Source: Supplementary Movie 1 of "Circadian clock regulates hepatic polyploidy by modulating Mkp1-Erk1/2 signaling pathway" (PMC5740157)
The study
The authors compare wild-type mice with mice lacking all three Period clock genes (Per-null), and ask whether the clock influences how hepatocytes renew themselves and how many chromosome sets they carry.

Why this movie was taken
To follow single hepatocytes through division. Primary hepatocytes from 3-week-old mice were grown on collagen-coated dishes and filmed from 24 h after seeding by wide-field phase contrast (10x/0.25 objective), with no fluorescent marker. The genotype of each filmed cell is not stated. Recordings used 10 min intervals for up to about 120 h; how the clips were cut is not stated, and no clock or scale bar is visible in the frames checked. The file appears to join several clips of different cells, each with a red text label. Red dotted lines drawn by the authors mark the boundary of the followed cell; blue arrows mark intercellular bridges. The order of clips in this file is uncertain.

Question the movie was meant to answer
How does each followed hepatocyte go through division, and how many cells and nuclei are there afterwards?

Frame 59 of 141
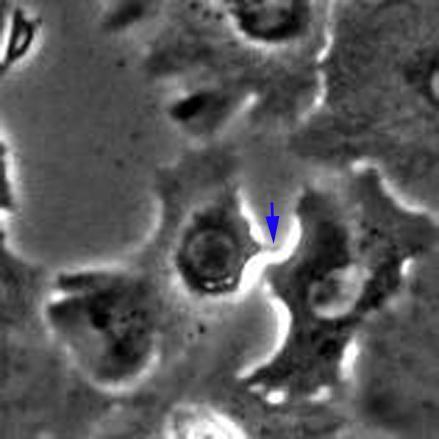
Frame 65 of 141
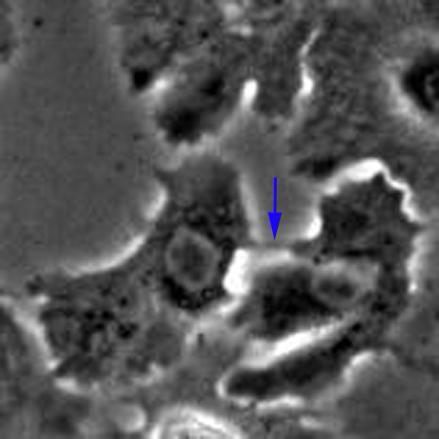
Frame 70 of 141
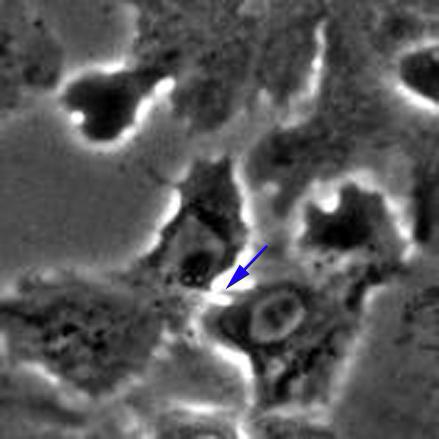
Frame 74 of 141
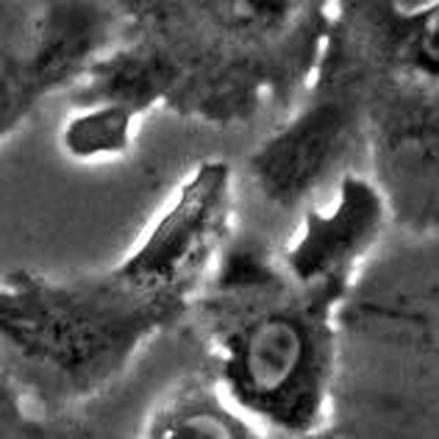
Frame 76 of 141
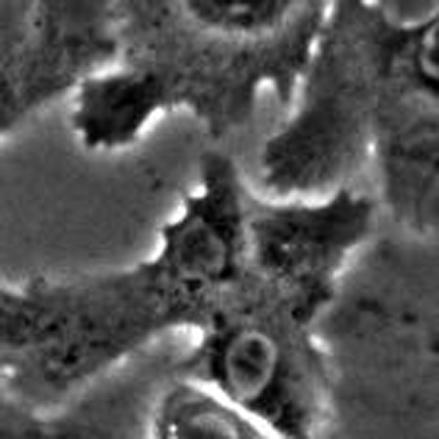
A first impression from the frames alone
The structure marked as the bridge may not be the contact that later merges. Seen: in frames 65-69 the arrow marks a thin grey strand between the daughters. In frame 70 it marks a bright contact beside the first daughter's nucleus, displaced by roughly a nuclear diameter or more in one frame step. In frames 73-77 mottled cytoplasm fills a broad zone that includes neither landmark clearly. Inference: there may be two contacts. The original bridge could have been cut or lost around frames 69-70, and a second contact may then have opened. That would be cell-cell re-fusion rather than bridge regression. It would still leave one binucleate cell, but by a different mechanism from the label 'abscission failure'. The arrow is the authors' placement, so its shift could also just follow a sliding bridge.

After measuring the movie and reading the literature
Bridge label jumps before two liver cells merge
In one filmed liver-cell division the thin strand that the authors mark as the bridge fades out in one frame step and their arrow jumps to another part of the same contact shortly before the daughters merge, but the movie has no marker that could show whether the bridge was ever cut.

The tests that would decide this, a membrane marker, a midbody marker and a cytoplasmic tracer, are missing from the recording. What follows is one cell.

A mouse hepatocyte rounds up and divides; its daughters stay in touch for about four hours and then merge into one cell with two nuclei, which the authors call abscission failure. The first reader asked whether the structure marked as the bridge is where the cells later join.

The observation holds. The arrow moves in small steps (median 5.9 px, at most 17.6) and then jumps 66 px, about 1.2 nuclear diameters, between frames 69 and 70. The cells did not jump: the whole field shifts by 0.2 px and nuclei and granules by about 5 px. The strand marked until frame 69 is no longer visible at frame 70.

That is not evidence of a cut. The signal is largely halo, it was fading from frame 66, and a larger drop at the arrowed place (49->50) occurred while the bridge was still marked intact. Nor is the lower contact new: from frame 62 a lobe of daughter 2 fills the gap below the strand, so the daughters share one long interface. It stays visible to about frame 73 and gives way broadly in frames 74-77. Stained bridges in fixed Per-null hepatocytes average about 25 um, so a 22 um shift of the label fits within one bridge or contact. I think it most likely that one edge of an extended contact let go and the authors relabelled what was left. A cut followed by re-fusion remains possible at about 12%.

It does not repeat: 0 of 2 other filmed failures. In Movie 2 the arrow stays at one junction, as in Supplementary Fig. 4g; in Movie 3 the cleft opens from the top as one front. Two cells say little about frequency.

The paper already prints the shift. Fig. 3b is the same cell: the 04:30 panel and cartoon put the bridge at the upper strand, and 05:30 shows that gap open and the contact lower, under one continuous bar. The text says the daughters, still connected, fused back together and does not mention the change of site. The nearest paper I opened, PMC11090133, shows late regression in human hepatocytes with proper markers.

What is left is a small caution: in this example cell the long bridge time joins two label positions, and continuity between them is assumed, not shown.

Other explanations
(1) True cut, then re-fusion through the second contact (first reader), about 12%. For: the strand is gone at frame 70 and merger follows elsewhere. Against: 0 of 2 other failures; a larger brightness drop (49->50, -98) happened with the bridge still marked intact; the two contacts coexisted beforehand; no marker.

(2) The same bridge slid, swung, or lay along the interface so that the arrow marks different points of it, about 17%. For: bridges of about 25 um are usual and daughter 2 moved far in frames 64-69. Against: the cells moved only about 5 px at the jump and no intermediate position is seen.

(3) Annotation only, with the true bridge in the lower part throughout, about 10%. For: before frame 62 both sites lie in one small contact zone. Against: the arrow consistently follows the upper line.

(4) Drift, splice or focus artefact, under 1%.

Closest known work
Nearest opened: PMC11090133 (passages read). Human hepatocyte organoids become binucleate by late cytokinetic regression, with loss of membrane anchorage to the midbody, shown with membrane and tubulin markers. Same outcome and late step; differs in having markers and describing regression, not fusion at another contact.

PMC5740157 (source, opened): same cell, both arrow positions printed.

PMC5125678 (passages read): time-lapse of furrow regression in TGFbeta-treated mouse hepatocytes; no change of contact site in the passages read.

Search listing only, not opened: PMC13047055 (daughter-cell re-coalescence after spindle-scaling failure), PMC6721694 (cell fusion listed beside cytokinesis failure in heated cancer cells).

Left as new: only the remark that the bridge label in this one cell changes site without comment. Searches covered titles and abstracts of open papers.

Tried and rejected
Control for the strand loss: brightness change at the arrowed place for every step; 69->70 (-71) is exceeded by 49->50 (-98), so brightness loss cannot stand for a cut. Minimum-cost path along daughter 1's rim: dips of 112, 113 and 133 (y 241-245) in frames 64, 65 and 69, but frame 68 has none, so not used. Along-interface kymograph blocked by the arrow at frame 70. Edge-band registration was noisy. Movie 3 cleft segmentation is unreliable in several frames. Movie 3's GFP was not used for continuity because both daughters inherit it.

